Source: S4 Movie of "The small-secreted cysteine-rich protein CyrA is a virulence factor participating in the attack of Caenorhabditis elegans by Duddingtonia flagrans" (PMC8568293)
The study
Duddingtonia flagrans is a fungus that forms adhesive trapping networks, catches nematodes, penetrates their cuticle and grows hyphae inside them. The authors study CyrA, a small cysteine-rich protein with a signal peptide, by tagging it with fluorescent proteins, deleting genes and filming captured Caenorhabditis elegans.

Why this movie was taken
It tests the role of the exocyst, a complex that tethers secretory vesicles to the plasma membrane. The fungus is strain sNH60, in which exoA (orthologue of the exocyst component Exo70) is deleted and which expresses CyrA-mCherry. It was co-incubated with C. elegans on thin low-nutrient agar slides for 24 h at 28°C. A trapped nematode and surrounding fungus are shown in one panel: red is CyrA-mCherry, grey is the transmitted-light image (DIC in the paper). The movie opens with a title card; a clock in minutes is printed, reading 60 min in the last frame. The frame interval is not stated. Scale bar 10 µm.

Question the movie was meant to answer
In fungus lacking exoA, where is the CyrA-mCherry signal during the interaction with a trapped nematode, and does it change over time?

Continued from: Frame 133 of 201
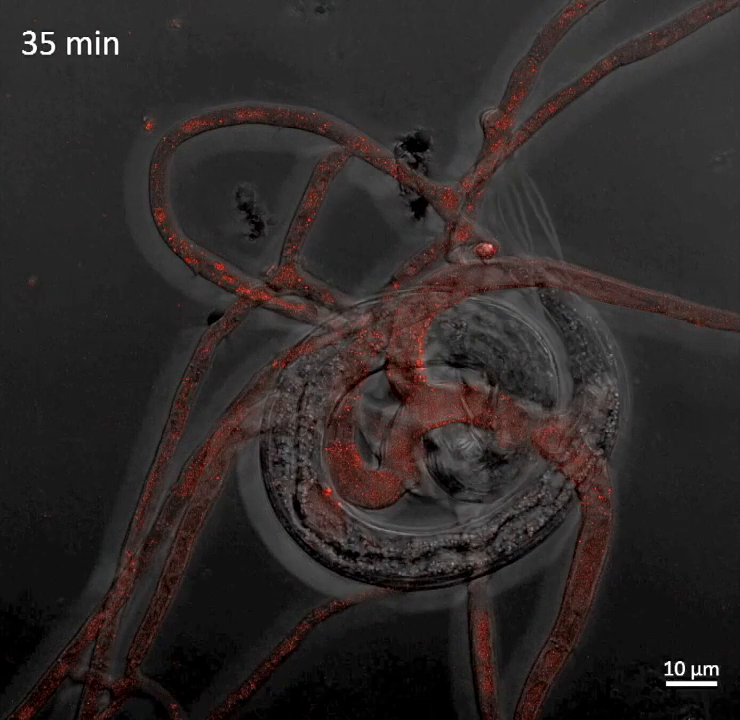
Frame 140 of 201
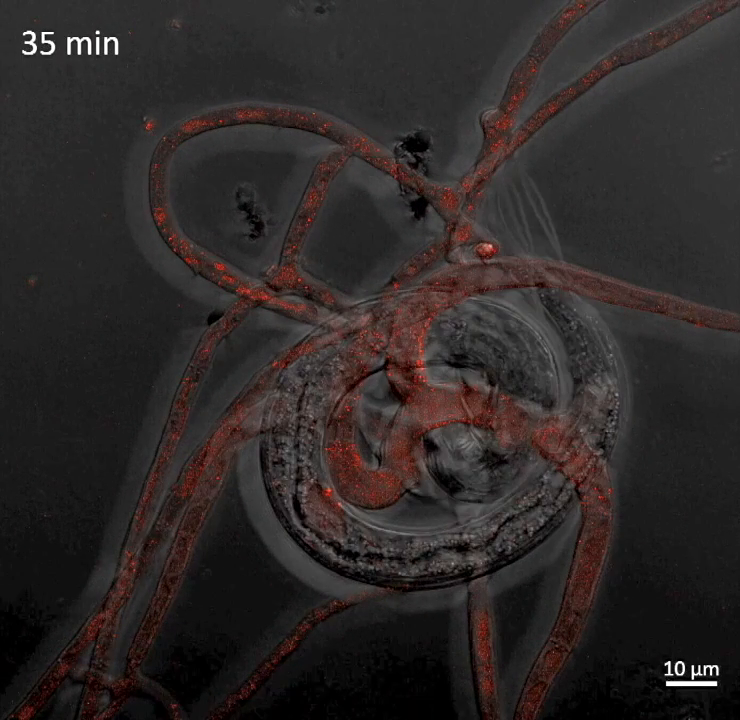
Neither the fungus nor the worm changes here: the clock stays at 35 min and the bulb, the CyrA-mCherry puncta and the worm's outlines all keep their places, so this held exposure cannot show whether the bulb is still growing.

The exposure does refine where CyrA sits at the base of the bulb. Its signal there is not one spot but a bright one and a weaker neighbour about 3 µm away, both along the border between trap cell and worm. They could be two sides of a collar around the narrow neck that crosses the cuticle, cut by the focal plane. Such a collar would suggest CyrA is delivered to or held at the entry pore without ExoA. Two separate carrier clusters would look the same, and a stack of focal planes would be needed to tell them apart. The bulb itself holds mostly diffuse, weak signal, with no bright rim to suggest CyrA lining its surface.

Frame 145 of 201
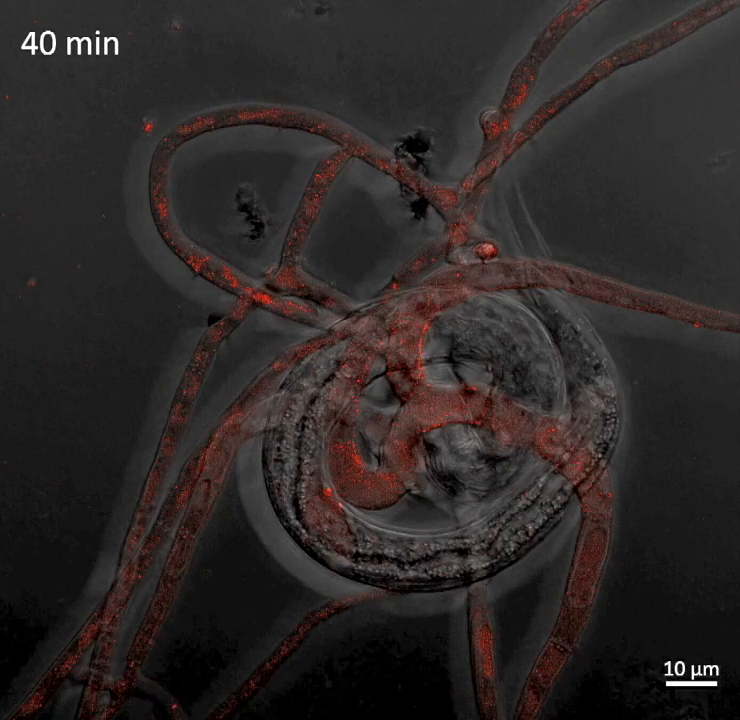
The fungus keeps enlarging its infection bulb inside the worm. The bulb's front has moved from about 9 to roughly 14 µm from the entry neck in 5 min, pushing along the body axis beside the dark gut line, and a paler shoulder reaches a few micrometres past the neck the opposite way. The front advances about 1 µm/min, at least as fast as before, so membrane and wall supply has not visibly run short without ExoA.

CyrA-mCherry still marks the bulb's base: the bright spot and its weaker neighbour hold their places on the trap–worm border while the bulb grows away from them. This persistence favours a pool anchored around the entry neck over passing carrier clusters, though vesicles and wall-bound protein remain indistinguishable. The bulb's own signal is diffuse with no bright advancing tip, but it is no longer slight: it now averages more than half the brightness of the trap cell, up from almost nothing at 30 min. CyrA is therefore entering or being made in the bulb as well as staying at its base. Any CyrA released into the worm could be too dilute to see.

In the trap cell, puncta have shifted toward the inner curve, and a new cluster has formed in the distant loop, again away from prey. The upper arm's concave edge keeps its lining.

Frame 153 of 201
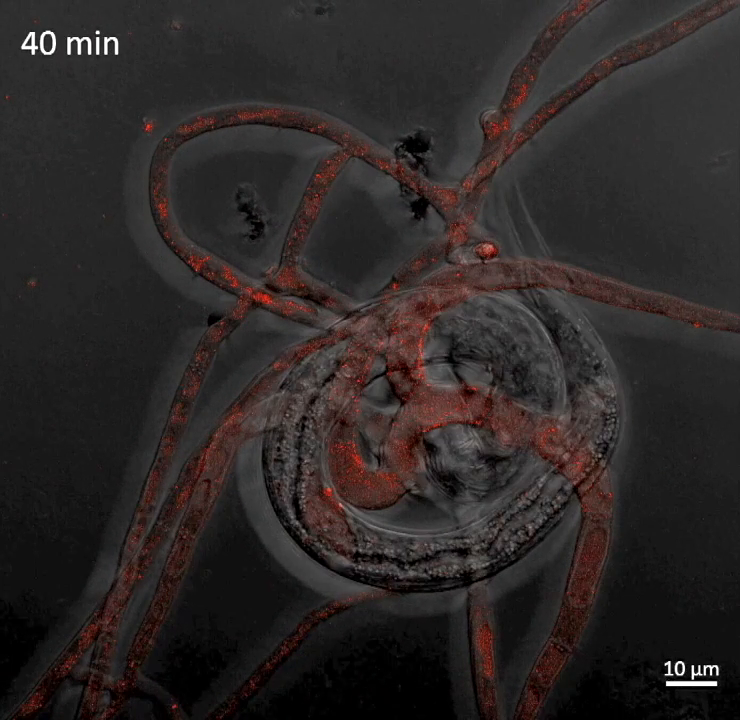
Neither the fungus nor the worm changes here: the clock stays at 40 min and the bulb, the CyrA-mCherry puncta and the worm's coil all keep their places, so this held exposure says nothing about whether the bulb is still growing.

The exposure does show CyrA organised at a second place near the prey. Where the trap's far arm crosses the worm's body, puncta form a curved, partly closed ring about 6 µm wide. It follows the outline of a rounded bulge in the trap and has been present since about 25 min with no bulb appearing beneath it. The simplest reading is CyrA carriers lining the cortex of a rounded trap cell or branch seen end-on, or crowding around a large vacuole. An entry site viewed end-on would also be ring-shaped, since the related cysteine-rich protein NipA forms a pore-like ring where this fungus penetrates (PMC11237121), but fifteen minutes without growth beneath it argues against that. The spots at the base of the established bulb therefore remain the better evidence for CyrA at a penetration site.

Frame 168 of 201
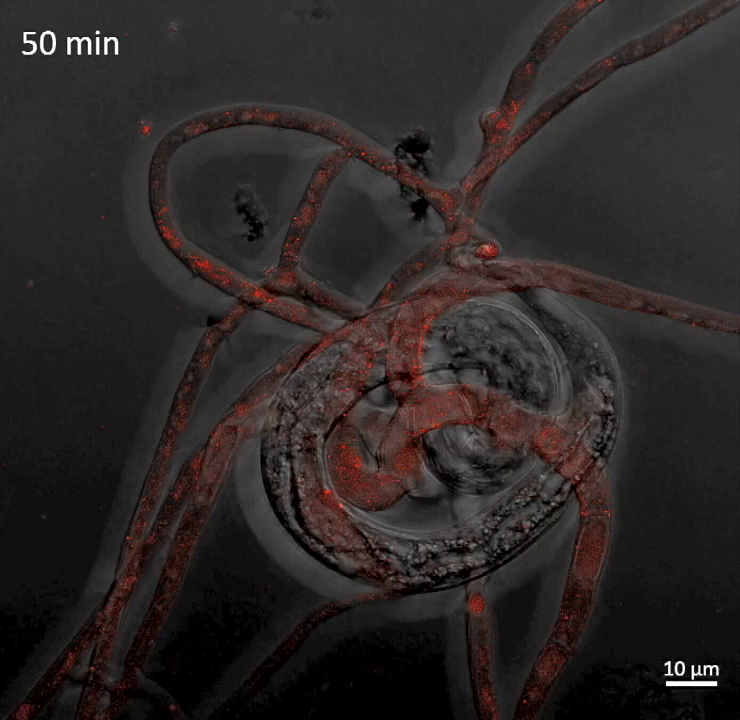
The fungus keeps growing inside the worm: over 10 min its front moves from about 14 to roughly 25 µm from the entry neck, narrowing as it pushes into the granular tissue, while a shorter, paler extension reaches 5–10 µm the other way along the body. The bulb may be starting to form trophic hyphae, though no separate hypha can be traced, and CyrA leaking along the body cavity would also make a front without a wall. The gut line and neighbouring tissue become increasingly distorted around it, probably by pressure, with digestion possible too.

CyrA-mCherry still marks the entry neck: both basal spots persist at constant brightness while the front moves away, strengthening the case for an anchored pool without ExoA. The bulb's diffuse signal has risen to about two-thirds of the trap cell's.

In a hypha below the worm, an elongated CyrA-rich body gains a small neighbour by 45 min, and only a compact, rounded body near the worm stands out at 50 min. That behaviour fits remodelling vacuoles. The ring on the trap's far arm persists, still without a second bulb.

The worm is quietening. Its free end has lost its repeated outlines, and the coil now keeps nearly the same position from one exposure to the next, unlike before 25 min. In other work CyrA contributes to paralysis (PMC11237121), but this movie cannot say what slows this worm.

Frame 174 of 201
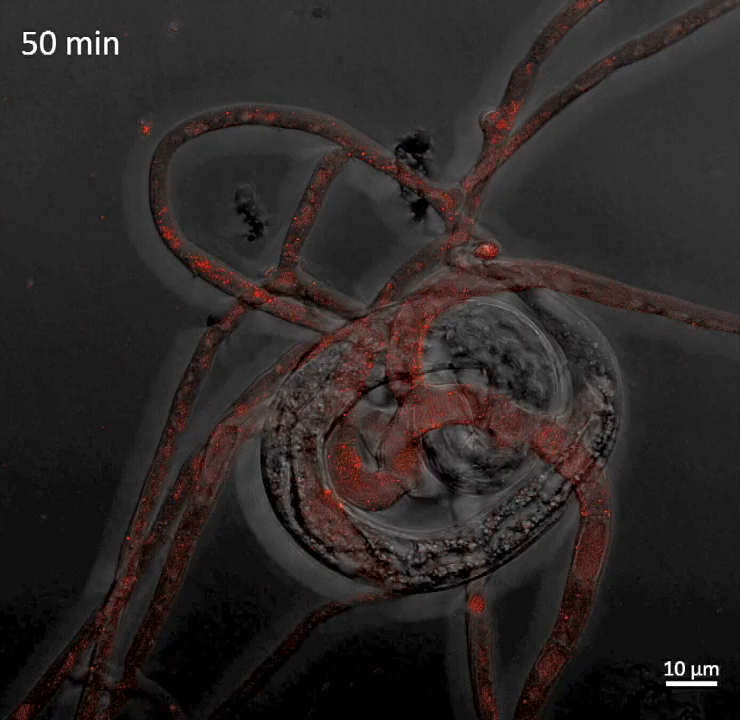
Neither the fungus nor the worm changes here: the clock stays at 50 min and the bulb, the CyrA-mCherry puncta and the worm's coil all keep their places. This held exposure therefore cannot show whether the bulb is still advancing or whether the worm has stopped moving for good.

The exposure does show how CyrA is divided across the entry site. The curled trap cell is packed with puncta, densest near its upper boundary and inner curve, and the two bright spots sit at the worm's border beside it. Beyond them, the bulb carries a mostly diffuse signal, about two-thirds as bright as the trap cell but with few puncta. CyrA-rich carriers may be retained in the trap cell or used at the neck, so that the bulb holds carriers too small to resolve, CyrA still in the ER, or protein already released around it. Overlying worm tissue could dim it further, and some of the signal could be autofluorescence, although the worm's tissue there was nearly dark before the bulb arrived. A strain without the mCherry tag would test that.

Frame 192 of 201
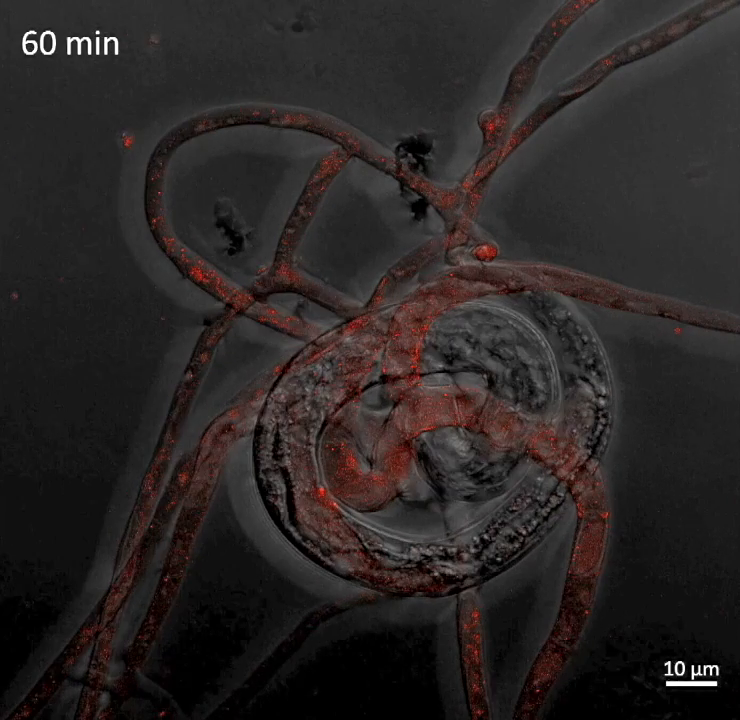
The fungus is extending through its prey in both directions: over 10 min the CyrA-labelled growth advances from about 25 to roughly 35 µm from the entry neck along the curve of the worm's body, and its paler arm on the other side of the neck reaches some 13–15 µm. Its elongated form increasingly suggests that the bulb is giving rise to trophic hyphae, although no tip or side wall can be traced. Growth continues at about 1 µm/min without ExoA.

CyrA-mCherry remains at the entry neck as a bright spot with its weaker neighbour, while signal in the growth is diffuse and no tip focus appears. Puncta again line the arch's concave edge. Below the worm, the compact CyrA-rich body gives way to puncta along the hypha, so that store can be remodelled away from the entry site. The distant loop has lost about a third of its CyrA signal since 50 min while the trap cell has not; loss of cytoplasm or a focus change could explain this.

At 55 min, large blurred outlines cross the field and are gone by 60 min. They do not join the coil and so belong to another nematode. The prey's own coil barely shifts, which fits waning movement but does not prove death.

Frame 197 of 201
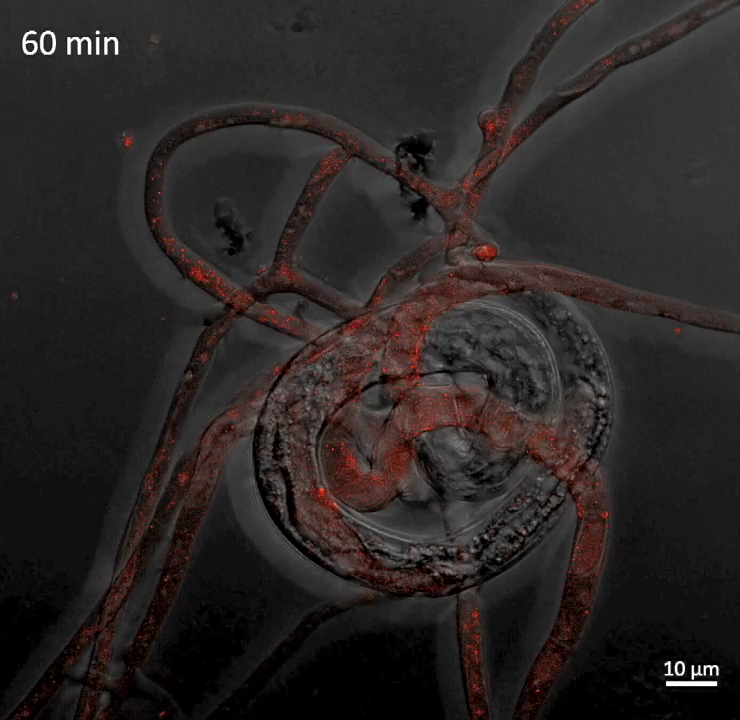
Neither the fungus nor the worm changes here: the clock stays at 60 min and the CyrA-mCherry signal, the internal growth and the coil keep their places. This held exposure cannot show whether growth continues or whether the prey has died.

The exposure does separate three CyrA pools at the entry site. In the curled trap cell, puncta crowd the inner curve, while the cytoplasm facing the worm holds few. The bright spot and its weaker neighbour lie beyond it, along the worm's body-wall line. Inside the worm, the growth holds diffuse CyrA at about two-thirds of the trap cell's brightness. No visible stream of carriers joins trap and neck, so the spots may be a long-lived deposit around the pore, or a pool that unresolved vesicles keep topped up; its brightness has stayed level since 25 min or risen slightly.

Over the hour, then, CyrA reached and stayed at the probable entry neck without ExoA, so ExoA is not strictly required for that. What differs from the same group's film of a CyrA-mCherry strain without this deletion is the balance: there the round bulb becomes far brighter than the nearly dark trap, whereas here the trap stays as bright as or brighter than the bulb. That fits less efficient delivery without ExoA, but expression and display may differ.

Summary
*D. flagrans* captures *C. elegans* in adhesive loops, then pierces the cuticle and grows inside. Secreted proteins such as CyrA should reach the surface in vesicles, which the exocyst normally helps tether. Here the ΔexoA fungus had already built traps and held a live worm at 0 min, with CyrA-mCherry as fine puncta throughout its hyphae and densest in trap cells, often along their inner rim, as in wild-type traps (PMC11237121). By 10 min CyrA had gathered at a new place, the outer bend of the curled trap branch, and by 15 min it formed a spot about 2 µm across on the worm's body-wall line. At 20 min a rounded body about 3.5 µm wide lay mostly on the worm's side of that line, and the CyrA signal there had halved. This probable infection bulb reached about 10 µm at 35 min. Its front was then about 25 µm from the neck at 50 min and 35 µm at 60 min, with a shorter arm growing 13–15 µm the other way, increasingly resembling trophic hyphae. CyrA stayed concentrated at its base. Worm tissue became distorted and, from about 35 min, its coil moved much less, though death was not shown.

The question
In the ΔexoA fungus, CyrA-mCherry lies mostly in puncta inside hyphae and trap cells, plus a bright focus where the trap borders the worm. The signal changes: scattered puncta (frames 52–67), a focus at the future entry site (74–93), a dimmer body just inside the worm (104–115), then a persistent spot with a weaker neighbour at the base of a growing bulb (133–197), whose diffuse signal rises to about two-thirds of the trap cell's. ExoA is therefore not strictly required for CyrA to gather at the entry site or for penetration. Accumulation in the bulb does look altered: in the same group's film of a CyrA-mCherry strain without the deletion, the round bulb brightens from about 35 min and far outshines the nearly dark trap, whereas here the trap stays brighter than the bulb. In *Verticillium dahliae*, deleting Exo70 likewise keeps most of a small secreted protein inside the attacking cell (PMC5362242). This is one worm per film, and expression and display may differ. Vesicles beneath the membrane cannot be distinguished from released protein, and entry is inferred from one plane.

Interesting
First, CyrA stays at the entry neck, at nearly constant brightness from 25 to 55 min, while the internal growth advances about 1 µm/min without a bright tip. CyrA may act at, or be retained in, a collar around the pore, where *V. dahliae* also secretes proteins (PMC5362242). Persistence is fairly certain; the collar is a guess. Z-stacks, a membrane marker and photobleaching recovery would test geometry and turnover.

Second, the attacking trap cell is rich in CyrA up to a transverse boundary, with a paler region beyond, and it keeps its brightness all hour while feeding a growing bulb. It may retain CyrA that would normally be exported, or make it as fast as it leaves. I am moderately sure of the pattern, not the cause. Matched-exposure filming of both strains with one promoter, and blocking new protein synthesis, would separate these.

Third, CyrA clumps and disperses in the loop away from prey, and in a hypha below the worm a large labelled body gives way to puncta. Some CyrA may enter endosomes or vacuoles that are remodelled. Confidence is low because focus and 5 min intervals limit tracking. Vacuole dyes, faster imaging and an mCherry cleavage blot would test this.

